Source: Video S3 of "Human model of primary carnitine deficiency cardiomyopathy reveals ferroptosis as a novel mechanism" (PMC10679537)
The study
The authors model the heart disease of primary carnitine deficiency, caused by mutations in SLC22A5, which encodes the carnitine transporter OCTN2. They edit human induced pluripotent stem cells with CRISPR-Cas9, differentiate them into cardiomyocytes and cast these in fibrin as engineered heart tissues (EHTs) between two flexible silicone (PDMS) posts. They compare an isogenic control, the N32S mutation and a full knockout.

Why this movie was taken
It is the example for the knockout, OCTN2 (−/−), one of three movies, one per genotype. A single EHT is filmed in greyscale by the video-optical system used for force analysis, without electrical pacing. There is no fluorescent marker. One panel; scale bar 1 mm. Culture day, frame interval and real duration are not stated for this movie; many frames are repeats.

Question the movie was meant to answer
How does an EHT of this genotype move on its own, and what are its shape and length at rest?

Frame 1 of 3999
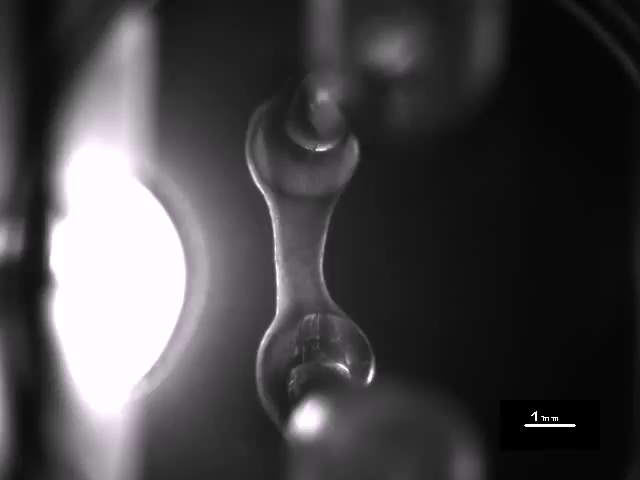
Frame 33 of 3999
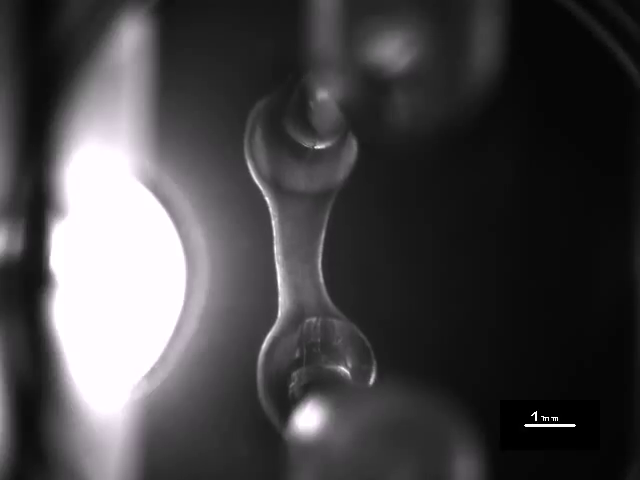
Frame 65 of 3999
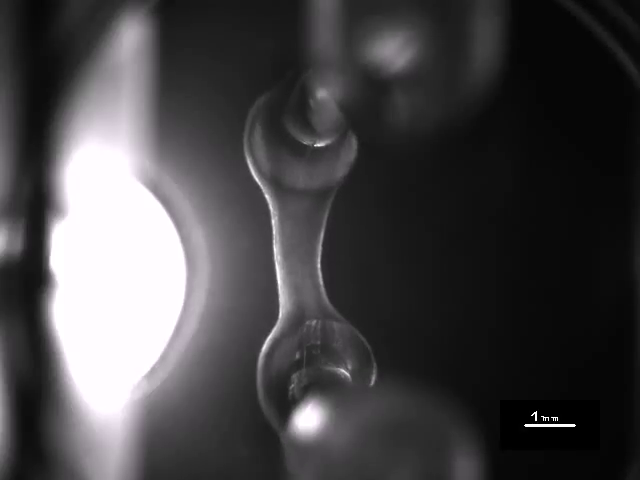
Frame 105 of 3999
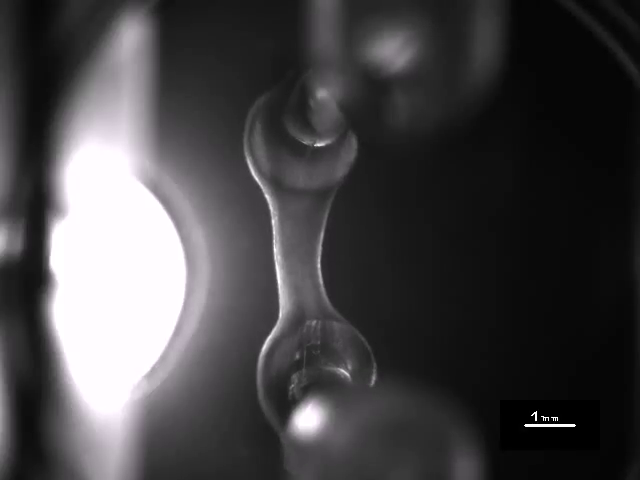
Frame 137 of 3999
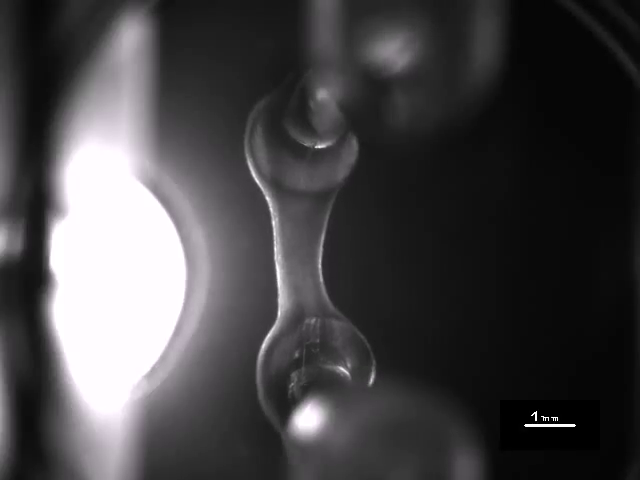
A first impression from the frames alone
Strong resting compaction paired with the smallest active pull. Notes: this strip has the shortest resting neck (about 2.6 mm, against 3.4 for probable N32S and 4.8 for probable control) and the smallest excursion (0.25 against 0.5 and 0.8 mm). Relative to neck length these are about 10, 15 and 17%, so much of the roughly threefold difference in excursion goes with length. Established: if posts and starting spacing are equal, a shorter resting tissue bends its posts more and carries more static tension. Inference: passive remodelling or tone may be raised while twitch force falls, perhaps through more non-myocyte compaction, stiffer matrix, or residual cross-bridge tone. Altered metabolism could drive this, as could casting, age or cell composition. Comparison rests on one tissue each and genotype inferred from file order.

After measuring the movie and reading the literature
Carnitine-transporter knockout heart strip: shortest at rest, weakest beat
Of three filmed lab-grown heart strips, the one lacking the carnitine transporter is shortest at rest and moves least with each beat, a pairing the source paper already measured in 91 to 153 strips per genotype and linked to activated fibroblasts.

An engineered heart strip pulls on two flexible posts in two ways: a standing pull that sets its length at rest, and a twitch added at each beat. The first reader saw the knockout strip as shortest at rest and smallest in twitch. Both hold in the one knockout movie, against one control and one N32S movie. Figure 1H prints the genotypes on stills that match all three. The resting neck is about 4.75 mm in control, 3.2 in N32S and 2.6 in knockout. Head excursion is 0.80, 0.50 and 0.32 mm, steady over 23, 37 and 30 beats; at the knockout's post edge it is about 0.24 mm.

That much of the excursion difference goes with length is true only for the neck, which leaves out the thick cuffs around the posts. Between post edges fractional shortening still roughly halves, though the control's upper edge is partly hidden. In the paper's groups length falls about 1.24-fold and force 1.8-fold.

Cause was not tested here and cannot be from the movies: nothing separates matrix, myofibroblast and cross-bridge tension, and post stiffness is unknown. The source paper already reports the pairing in 91 to 153 tissues per genotype, follows it through culture, and shows that resting length tracks cardiomyocyte purity in both mutant lines but not in control. It finds fibroblasts at 4, 10 and 23% of nuclei, one pool each, and reads the short length as a sign of fibroblast activation. That is the reader's leading proposal. Points against a simple story: 2 of 7 knockout batches reach the lower end of the control range, the shortest tissues come mostly from one batch, and quiescent fibroblasts added to such tissues raise force.

Related work is close. In rat strips endothelin-1 shortened resting length with the strongest fibrosis, and preload was calculated from post bending. TGF-beta with fibroblasts raised resting tension and cut active force in human micro-tissues.

I tried one step further: does the knockout at rest carry more load than the control at full contraction? In this pair of movies, yes, if posts are equal (2.6 against 3.95 mm of neck). But N32S passes too, and with a borrowed post factor only 3 of 7 knockout batches rest below the estimated control peak. The words preload, afterload, passive and stiffness do not occur in the main text, so this conversion is left over, but it is a re-expression of published lengths. The finding is confirmed and already published.

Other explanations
1. Residual cross-bridge tone in energy-poor myocytes (about 15%, untested). For: longer relaxation time in -/- (Fig. 1D). Against, weakly: carnitine changed resting length little (Fig. S5G, a small rise marked only in N32S) despite strong metabolic effects. The flat baseline between beats does not exclude constant tone.
2. Input purity, batch or casting (about 12% as main cause). For: strong purity dependence, and one short batch. Against: input cTnT similar (87.5, 84.1, 86.2%); control stays ~5.3 mm even at ~75% cTnT. Probably amplifies the genotype effect.
3. Smaller excursion only because the tissue is shorter (about 5%). For: neck-normalised values converge to 12.6-17%. Against: post-edge and paper lengths leave most of the deficit.
4. Different rig, magnification or posts (<5%). Same scale bar, similar static spots, group replication; stiffness unknown.
5. High standing load depresses the twitch (possible contributor, untested). For: PMC3505530, afterload enhancement lowers later force, but it left resting length unchanged, and softer posts gave higher force.

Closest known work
Nearest: PMC10679537 (opened; source): same finding, replicates and fibroblast explanation. Left over: only the conversion of resting length to standing load.
PMC3505530 (opened in passages; rat fibrin EHT on silicone posts): already computes diastolic preload from resting post deflection (0.8 mN); endothelin-1 shortened resting length with the strongest fibrosis; afterload enhancement lowered force without changing resting length. Same readout and fibrosis-shortening link; other species and trigger.
PMC13574545 (opened in passages; human micro-heart tissue): TGF-beta lowered active force and raised resting tension, strongest in MYBPC3-mutant tissue with 25% added fibroblasts. Same pairing; other gene, exogenous trigger, dated later.
PMC10828555 (opened in passages) and PMC13387363 (opened in passages): added hiPSC fibroblasts compact EHTs but raise force; differ in that fibroblasts are added by design.
PMC4944531 and PMC7561618: not available.

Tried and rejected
Magnification or spacing artefact: scale bar agrees, static spots agree where measurable. Single tracking box: rejected, -/- values vary up to 1.8-fold with box. Automatic neck width: rims picked wrongly, not used. By-eye digitisation of Fig. 2 gave force-length r about 0.9 in mutant batches, but pairings at tied purity were assumed, so it is not evidence. General claim that knockout tissue at rest is loaded more than control at peak: tested against batches and cut back, since it fails in 4 of 7 knockout batches. Post factor 0.26 mN/mm comes from another laboratory. Literature search for carnitine deficiency with resting tension in engineered tissue returned only the source paper as an engineered-tissue study.

